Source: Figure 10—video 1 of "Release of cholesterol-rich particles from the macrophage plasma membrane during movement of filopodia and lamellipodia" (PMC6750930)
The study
Earlier work found ~30-nm cholesterol-rich particles on the substrate around cultured mouse macrophages. The authors use live-cell imaging, scanning electron microscopy (SEM) and other methods to ask how these particles come from the plasma membrane and what they contain.

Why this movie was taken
Most of the experiments use cells on coated glass; here the authors look at a live macrophage in contact with a dead one. The cells are RAW 264.7 mouse macrophages on poly-D-lysine-coated gridded glass-bottom dishes, in medium with 10% FBS; no drug treatment is mentioned. Single greyscale panel, no fluorescent marker mentioned; one image every 5 min for 20 h. No scale bar or clock is visible in the frames supplied. According to the caption, a white arrow marks the dead macrophage, a red arrow marks the lamellipodia of a live macrophage, and a white box marks the region later imaged by SEM. The ~30-nm particles were examined by SEM, not in this movie.

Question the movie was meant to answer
How does a live macrophage, including its edges, behave next to a dead macrophage over 20 h?

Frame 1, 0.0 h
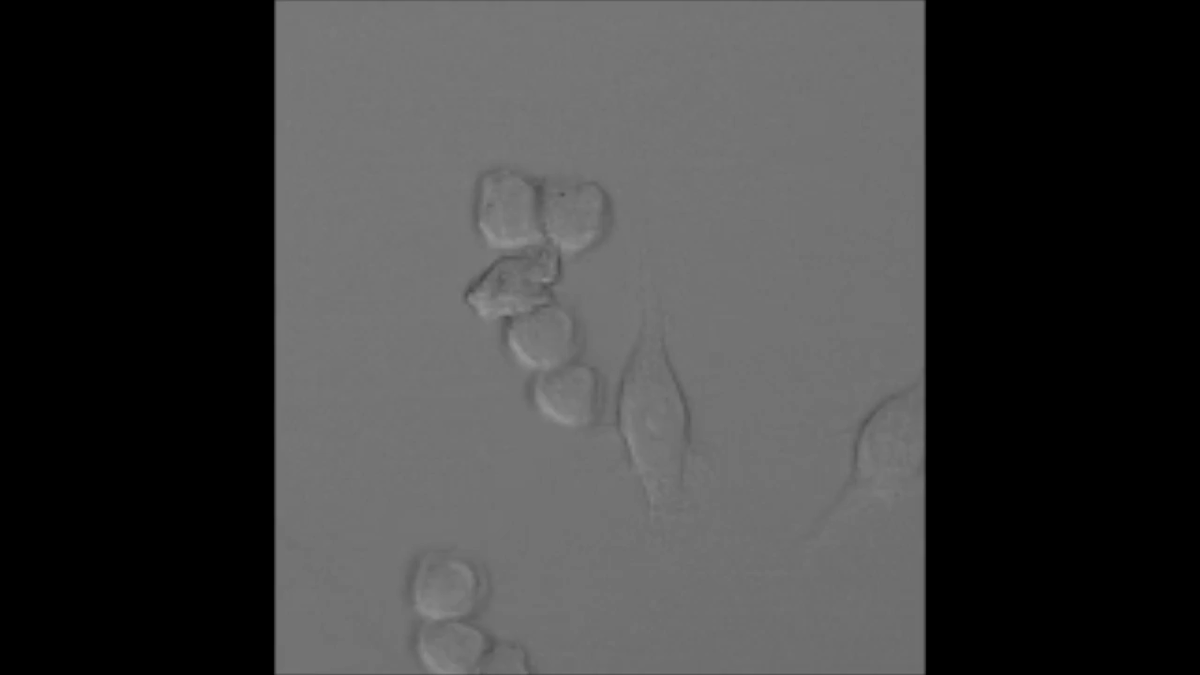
RAW 264.7 macrophages are adherent phagocytes. They crawl and probe by polymerising actin into thin lamellipodia and filopodia, hold the substrate through integrin-based and, on poly-D-lysine, charge-based contacts, and retract by actomyosin contraction. In other work, macrophages recognise dying neighbours through exposed phosphatidylserine and extend membrane around them to engulf them. This movie asks how a live cell's edge behaves beside a dead one. That matters because a moving edge, as it adheres and pulls back, could leave plasma-membrane material behind, though ~30-nm particles cannot be resolved here.

At the start, the macrophages are in two states of adhesion. Most sit in short chains as compact, rounded cells with steep sides and no obvious lamellipodia, so they are weakly spread. Two others are flattened and polarised: one is a spindle drawn out into tapering processes with a faint, thin veil at one end, and the other, at the field's edge, trails a long process. A fine strand seems to link the spindle cell to the nearest rounded cell, possibly a filopodium or retraction fibre.

Within the upper chain, one cell is crumpled and angular, touching rounded neighbours on both sides. It is probably the dead macrophage, but no arrow marks it yet, and a single frame without a viability dye cannot prove death. Lasting immobility would support that reading.

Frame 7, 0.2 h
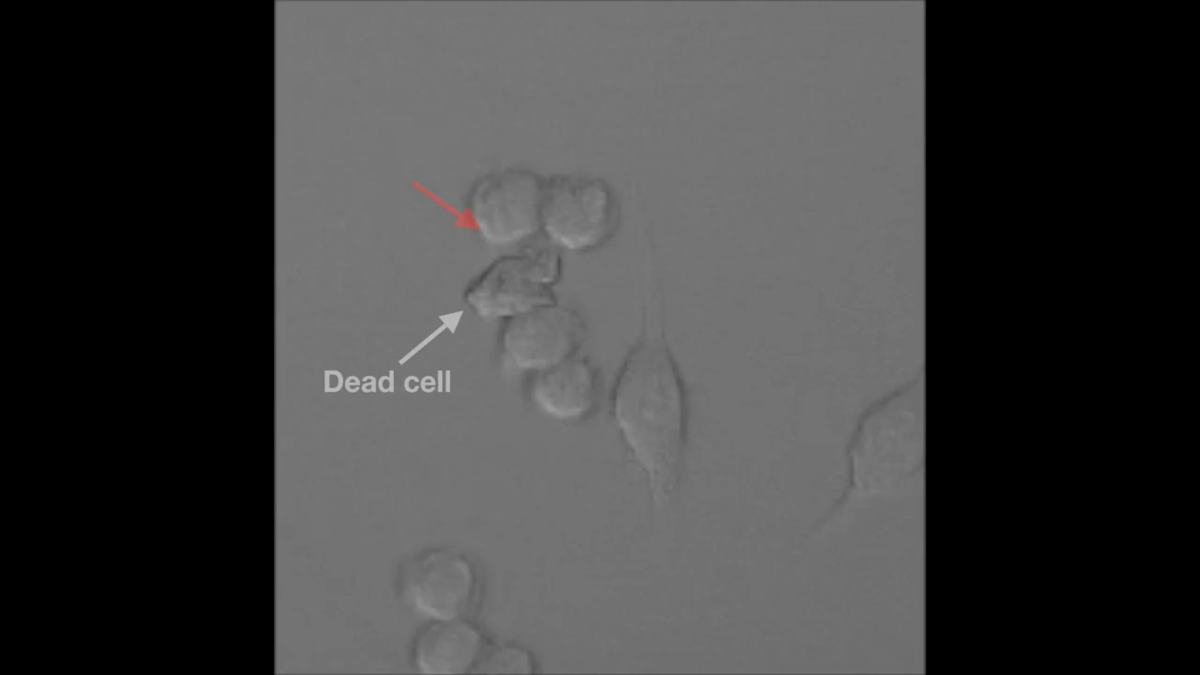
The live macrophages are remodelling their edges while the dead one stays inert. The authors' label confirms the crumpled cell as dead, and its angular outline keeps the same folds, as expected without actin turnover or contraction. The live cell marked for its lamellipodia has become rounder and slightly bumpy, but no broad sheet is distinct yet. Its partner and the cell below the corpse also have more irregular margins, probably from small actin-driven ruffles or blebs. None has visibly wrapped the corpse.

The spindle cell has redistributed its membrane: its body is more compact, the veil at one end has largely gone, and the opposite process is longer and thinner. Actomyosin contraction with protrusion at the far end could explain this, though adhesions holding retraction fibres as the body withdraws could look similar. The strand to its neighbour is no longer visible, so it has detached, retracted or left focus. The first images are a held still, so these changes appear in one step and their speed is uncertain.

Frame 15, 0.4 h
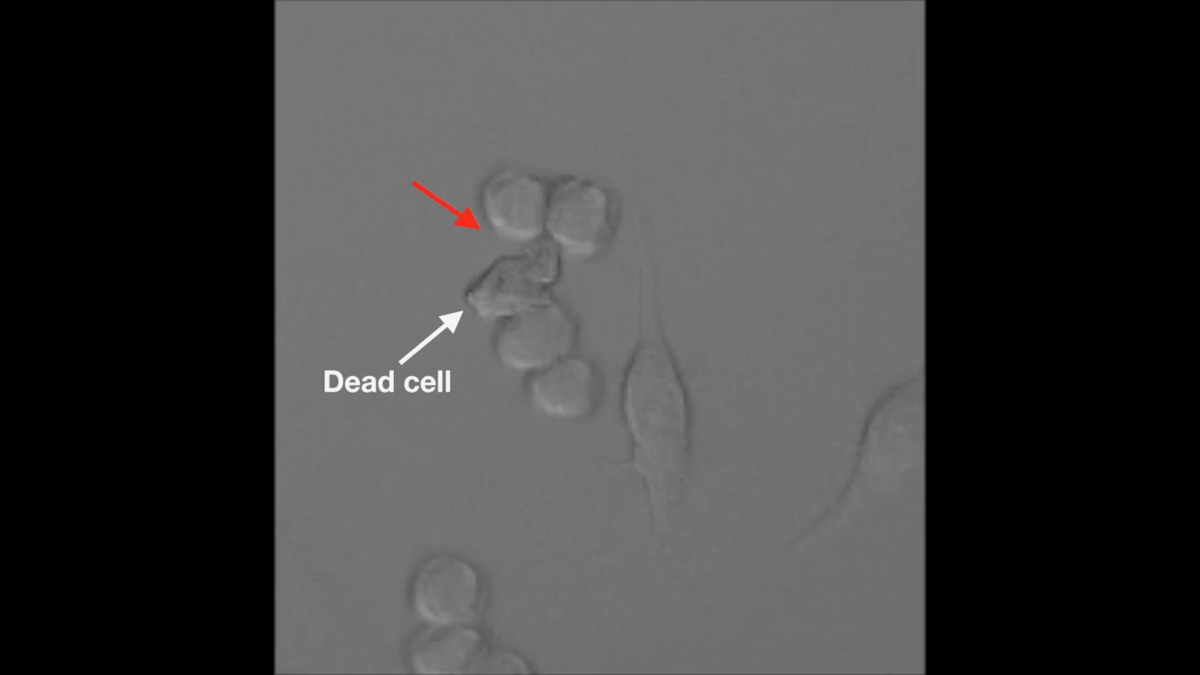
The live macrophages are turning over their edges around a corpse that still keeps the same folds. The cell marked for its lamellipodia has pulled its outer margin back from the arrow tip and is now smaller in outline and smoother. The bumps seen earlier were therefore short-lived, as expected when actin ruffles or blebs collapse and cortical actomyosin tightens. Its partner bulges slightly on the side toward the corpse. The cell below has shifted against the corpse and now obscures its lower corner, which could be early probing or simply crowding. No phagocytic cup is evident.

The spindle cell has narrowed and moved slightly away from the chain, and its long process is visible over a shorter length. Hair-like strands now extend sideways from its other end; they may be new filopodia or retraction fibres still anchored to the poly-D-lysine. The cell at the field's edge has withdrawn its body while its process lengthens, which favours a tail held by adhesions.

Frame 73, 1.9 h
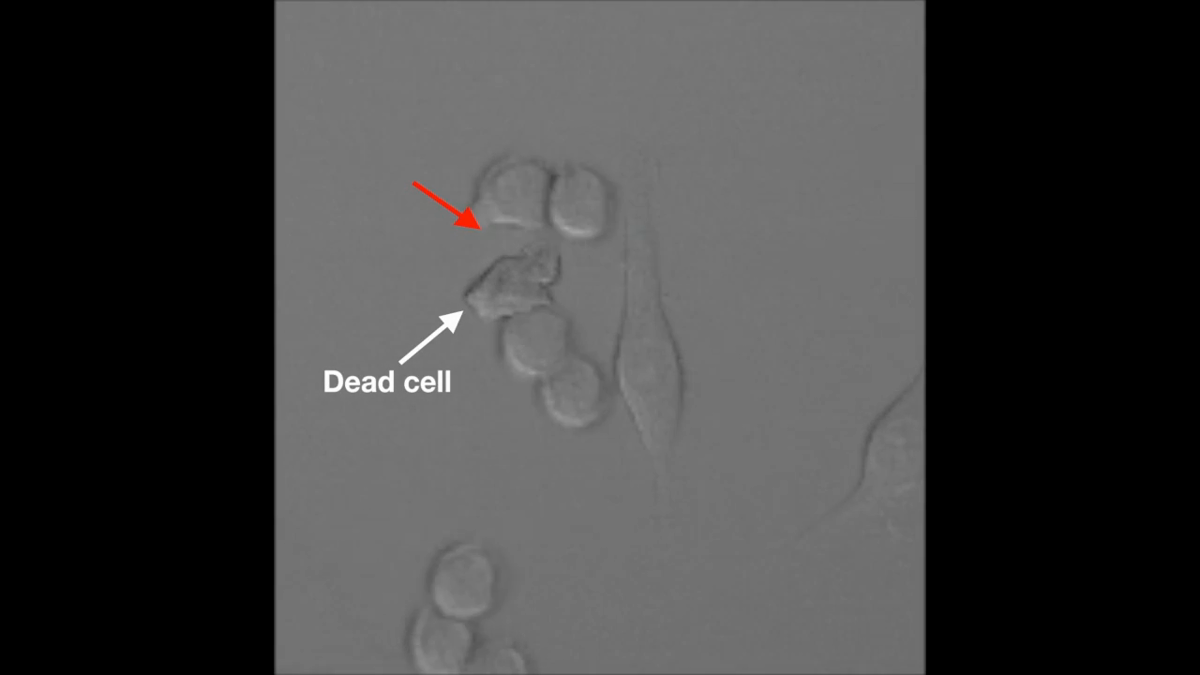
The marked live macrophage spreads twice, first away from the corpse and then toward it, while its pair loses contact with the corpse. At about 0.5 h its far margin fans into a broad, low rim and its body lifts clear of the corpse; by 0.6 h it is rounder again. The two cells then pivot around each other, with the partner staying beside the corpse's upper knob or just above it. Only in the last image or two does a clear gap open. By 1.9 h the marked cell flattens on the side facing the corpse and pushes a low, thin corner to the arrow tip, its first distinct lamellipodium on that side, probably built by Arp2/3-branched actin. The corpse keeps its folds, so touching it has not led to engulfment; recognition may be weak, or the contact merely crowding.

The spindle cell's upper process grows a frilled tip at 1.6 h, loses it, and by 1.9 h has widened from a thin strand into a broad extension as the body shifts up and the opposite end tapers. That process is therefore now its leading side. Short filaments at the trailing end were transient, consistent with filopodia or retraction fibres that soon released.

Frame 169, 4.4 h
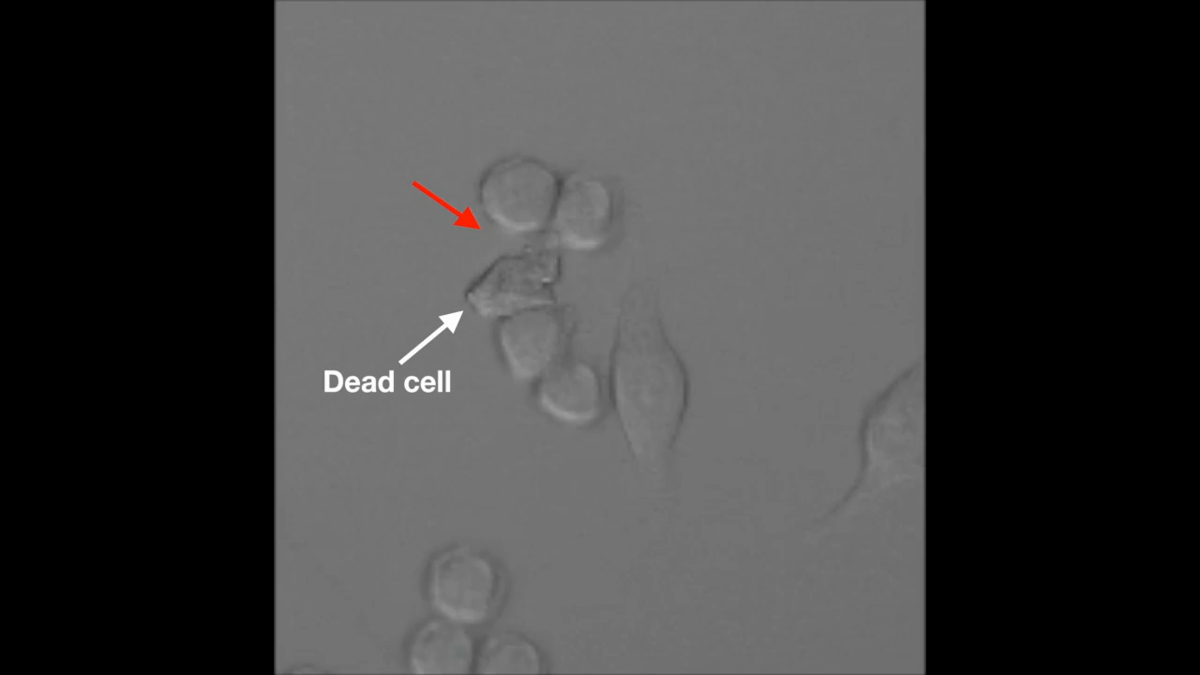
The live macrophages make brief protrusions and withdraw them, without yet committing to engulfing the corpse. The marked cell's thin corner is gone by the next image, at about 2.0 h, and the cell rounds up by 2.4 h. It flattens again toward the corpse near 4.0 h, then rounds once more. Such cycles probably reflect branched-actin assembly losing to cortical tension when new adhesions fail to mature. Its partner comes down beside the corpse's upper knob with a pointed lip near 2.8 h, stays alongside until about 3.1 h and withdraws by 3.5 h. By 4.4 h a small, thin flap spans the gap, probably from the partner: renewed contact, but no cup. The cell below stays against the corpse, sends a ragged margin sideways at 3.3 h, and narrows to a wedge with a rough fringe by 4.4 h. The corpse keeps its main folds, as expected of an inert body.

The spindle cell shortens its long upper process early, re-extends it as a thin strand to its rounded neighbour at 3.6-4.2 h, then becomes shorter and broader. I was therefore wrong to treat that process as a lasting leading side. A frilled lower margin and a short lateral spike near 2.7 h suggest competing protrusions rather than stable polarity.

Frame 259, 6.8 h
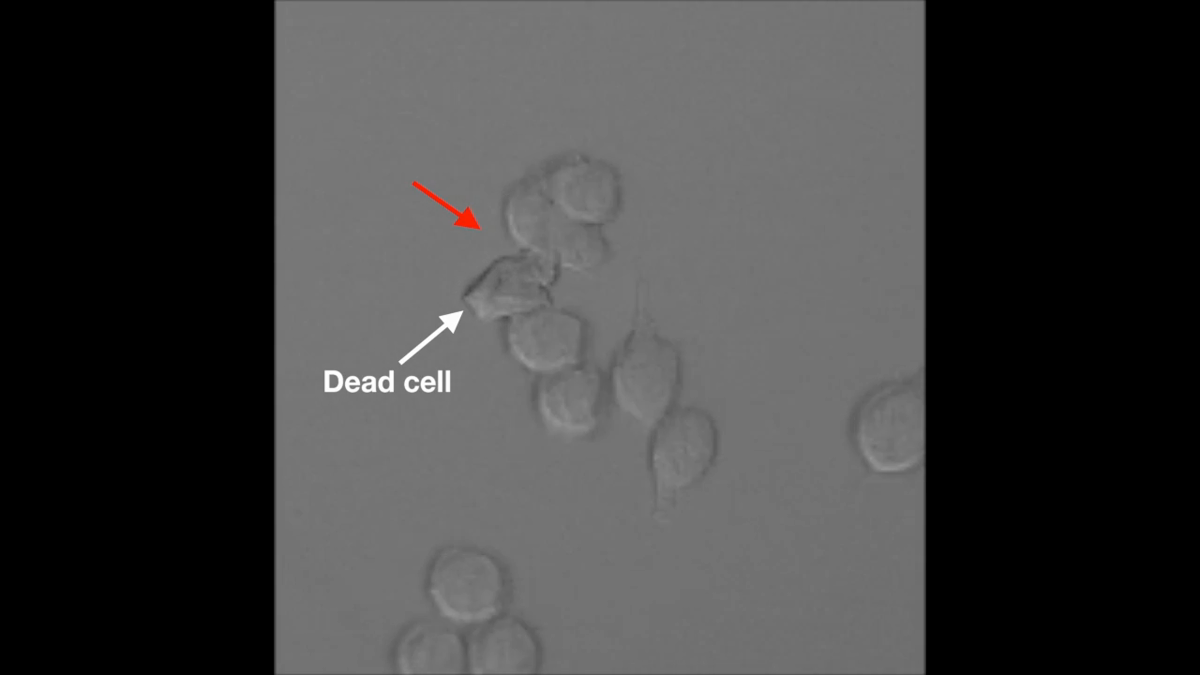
The spindle-shaped macrophage divides, so this is a proliferating population as well as a phagocytic one. It is still drawn out at 5.0 h and a sphere by 5.2 h, as expected when mitotic cells dismantle most adhesions and stiffen their cortex. Fine strands still project along its former long axis. It elongates by 5.7 h and is two daughters by 5.8 h, side by side roughly across that axis. By 6.8 h they respread with opposite polarity, one with thin strands upward and the other with a tapering process downward. They thus recover the mother's axis although the division ran across it, so retraction fibres or adhesive traces she left probably guide respreading; in other cells, daughters respread along retraction fibres into the mother's footprint (PMC7614879). The cell at the field's edge rounds up within one image step, by 6.8 h, probably also entering mitosis, though simple detachment would look similar.

Beside the corpse, the small flap is gone by 4.6 h. Low lips form under the partner at 5.2 h and under the marked cell at 5.8-6.0 h without clearly bridging the gap. From 6.4 h the marked cell reaches the corpse's upper knob, then moves down onto it and bulges sideways beneath its partner; the extra lobe is probably its own, but a third cell cannot be excluded. The knob looks slightly pushed or covered, while the main folds persist: contact, not engulfment.

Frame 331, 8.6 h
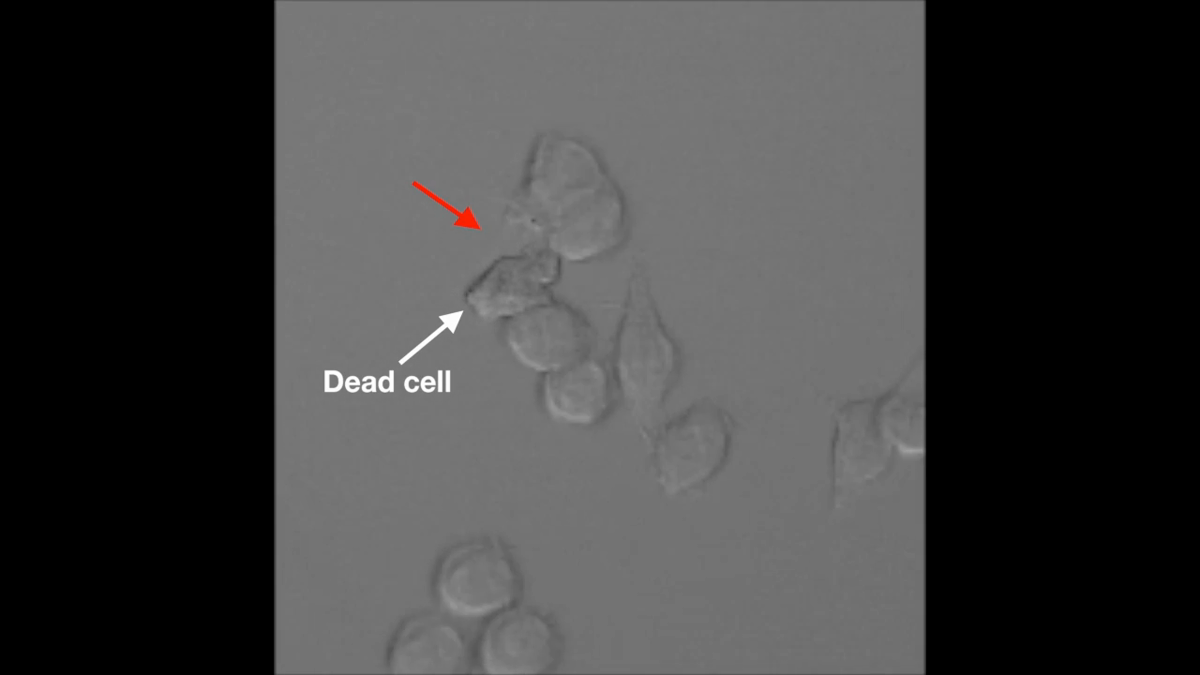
The marked macrophage shifts its body away from its lamella, stretching a thin sheet beside the corpse and then partly withdrawing it. By 7.4 h most of its thickness lies in the lobe beneath its partner, with a flat sheet reaching back toward the arrow tip. This supports the lobe being its own rather than a third cell. The sheet narrows to a taut, straight edge by 8.0 h, then becomes a frilled, low patch as the body moves off. Actomyosin contraction against lingering adhesions probably explains this, though new ruffling could contribute. Such a strained edge could shed membrane, but none can be resolved here. The corpse's upper knob is exposed again and its folds persist, so contact has not become engulfment.

The cell at the field's edge appears as two by 7.7 h, and one flattens with long processes by 8.3 h, strengthening the mitosis reading. The earlier daughters separate, and the upper one elongates into a spindle like its mother.

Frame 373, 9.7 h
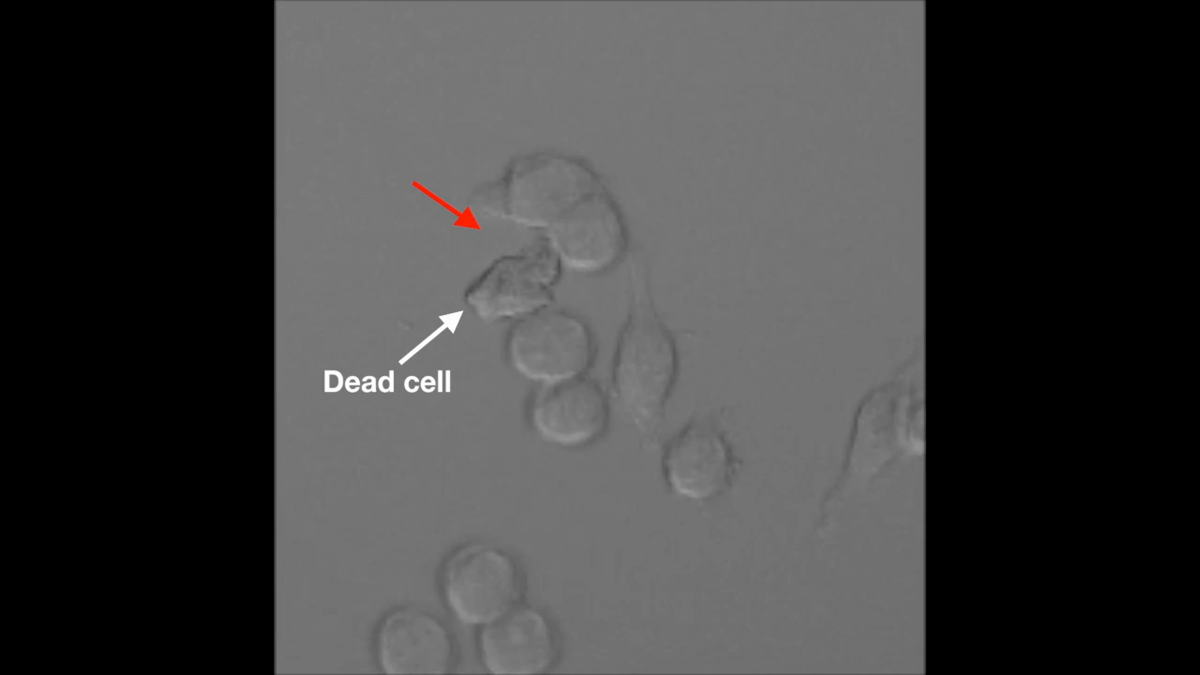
The live pair beside the corpse completes another cycle of edge collapse and regrowth. The frilled patch is drawn in and both cells are rounded by 9.0 h. The upper cell then flattens into an angular outline, a low, ragged protrusion appears by 9.6 h, and by 9.7 h a thin wedge extends past the arrow tip. Renewed branched-actin assembly after a contractile phase probably explains this. The wedge belongs to the upper cell, so my assignment of the earlier lamella to the cell in the lower lobe is now uncertain; the partner may have made it.

The lower cell still touches the corpse's knob, but the wedge points along the substrate rather than around the corpse, whose folds persist. The cell below the corpse rounds and moves down, reducing its contact, so proximity alone is still not triggering engulfment.

The lower daughter retracts into a compact body fringed with short spikes, probably retraction fibres; so soon after division, another mitosis is unlikely. At the field's edge, a live cell draws out a long, thin process.

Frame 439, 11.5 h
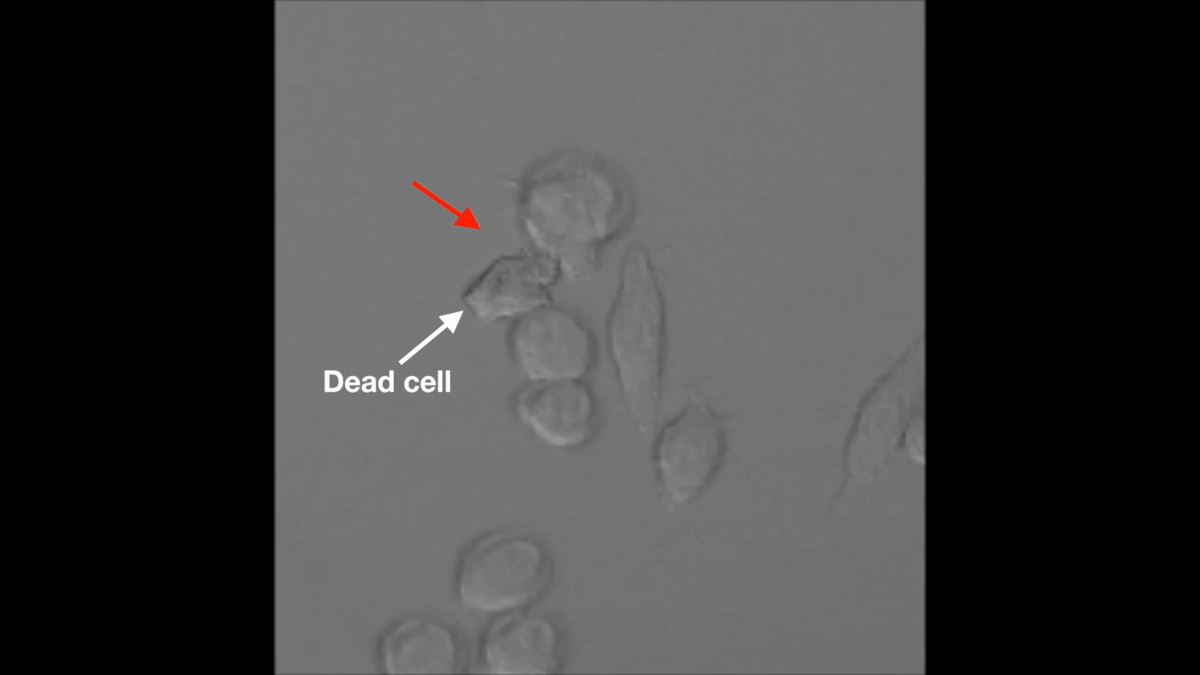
The live pair keeps cycling its edge, briefly straddles the corpse's knob, then piles up beside it. The wedge is withdrawn by 10.0 h, returns as a ragged protrusion at 10.2-10.4 h, smooths into a low sheet at 10.5 h and shortens by 10.7 h. Instead of simply collapsing, it swings down: at 11.0 h a thin margin lies on one shoulder of the knob while the lower body rests against the other. By 11.2 h that margin has lifted away, so even this partial embrace did not become a cup. Such short-lived protrusions suggest branched-actin growth repeatedly overtaken by contraction before adhesions stabilise.

By 11.5 h, the bulk of the pair has shifted up from the corpse's knob and become one thick, rounded mass, probably one cell on top of the other; fusion cannot be excluded. A thin, ragged flap now lies beside the knob where the lower body had been. It is probably membrane still adhering as that body withdrew, although a new lamellipodium could look similar. The corpse keeps its folds even though the cell below has pressed back against it.

The lower daughter respreads into a tapered shape, arguing against another mitosis. Its sister sends out brief frilled tips, then smooths into a slender spindle.

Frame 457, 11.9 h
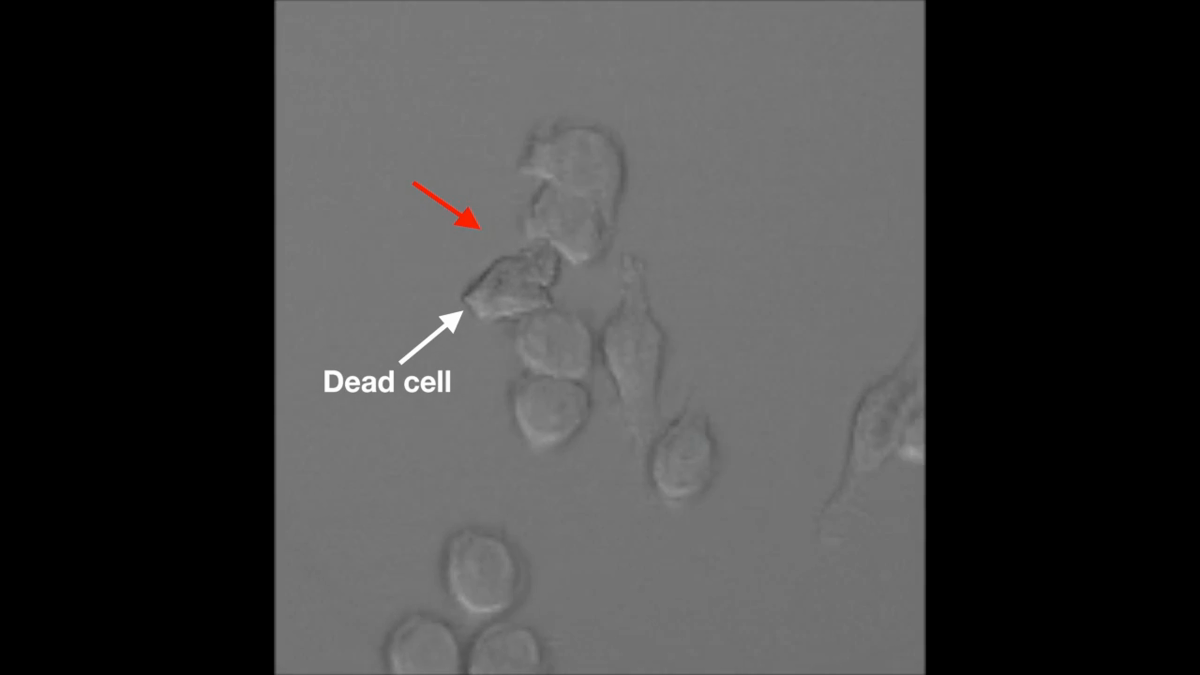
The live pair comes apart again into two cells, which makes the fusion I left open at 11.5 h unlikely: the thick mass lengthens by 11.6 h, and a boundary between two bodies is clear by 11.8 h. The flap beside the corpse's knob is mostly gone by 11.6 h, as expected if it was membrane trailing behind a withdrawing body, though a short-lived lamellipodium would also fit. By 11.9 h the lower cell again abuts the knob, while the upper cell extends a ragged ruffle away from the corpse. The corpse's folds persist, with no cup around them.

The lower daughter turns its edge over fastest. It spreads a thin, streaked fringe, then a frilled lamella with hair-like strands at the opposite end, and by 11.9 h has rounded up, keeping a fine spike. Contraction probably outpaced adhesion; the strands may be retraction fibres, where membrane could be left behind, though none is resolved. At the field's edge, the long process ends in a thin, spread tip, suggesting protrusion there rather than a purely passive tail.

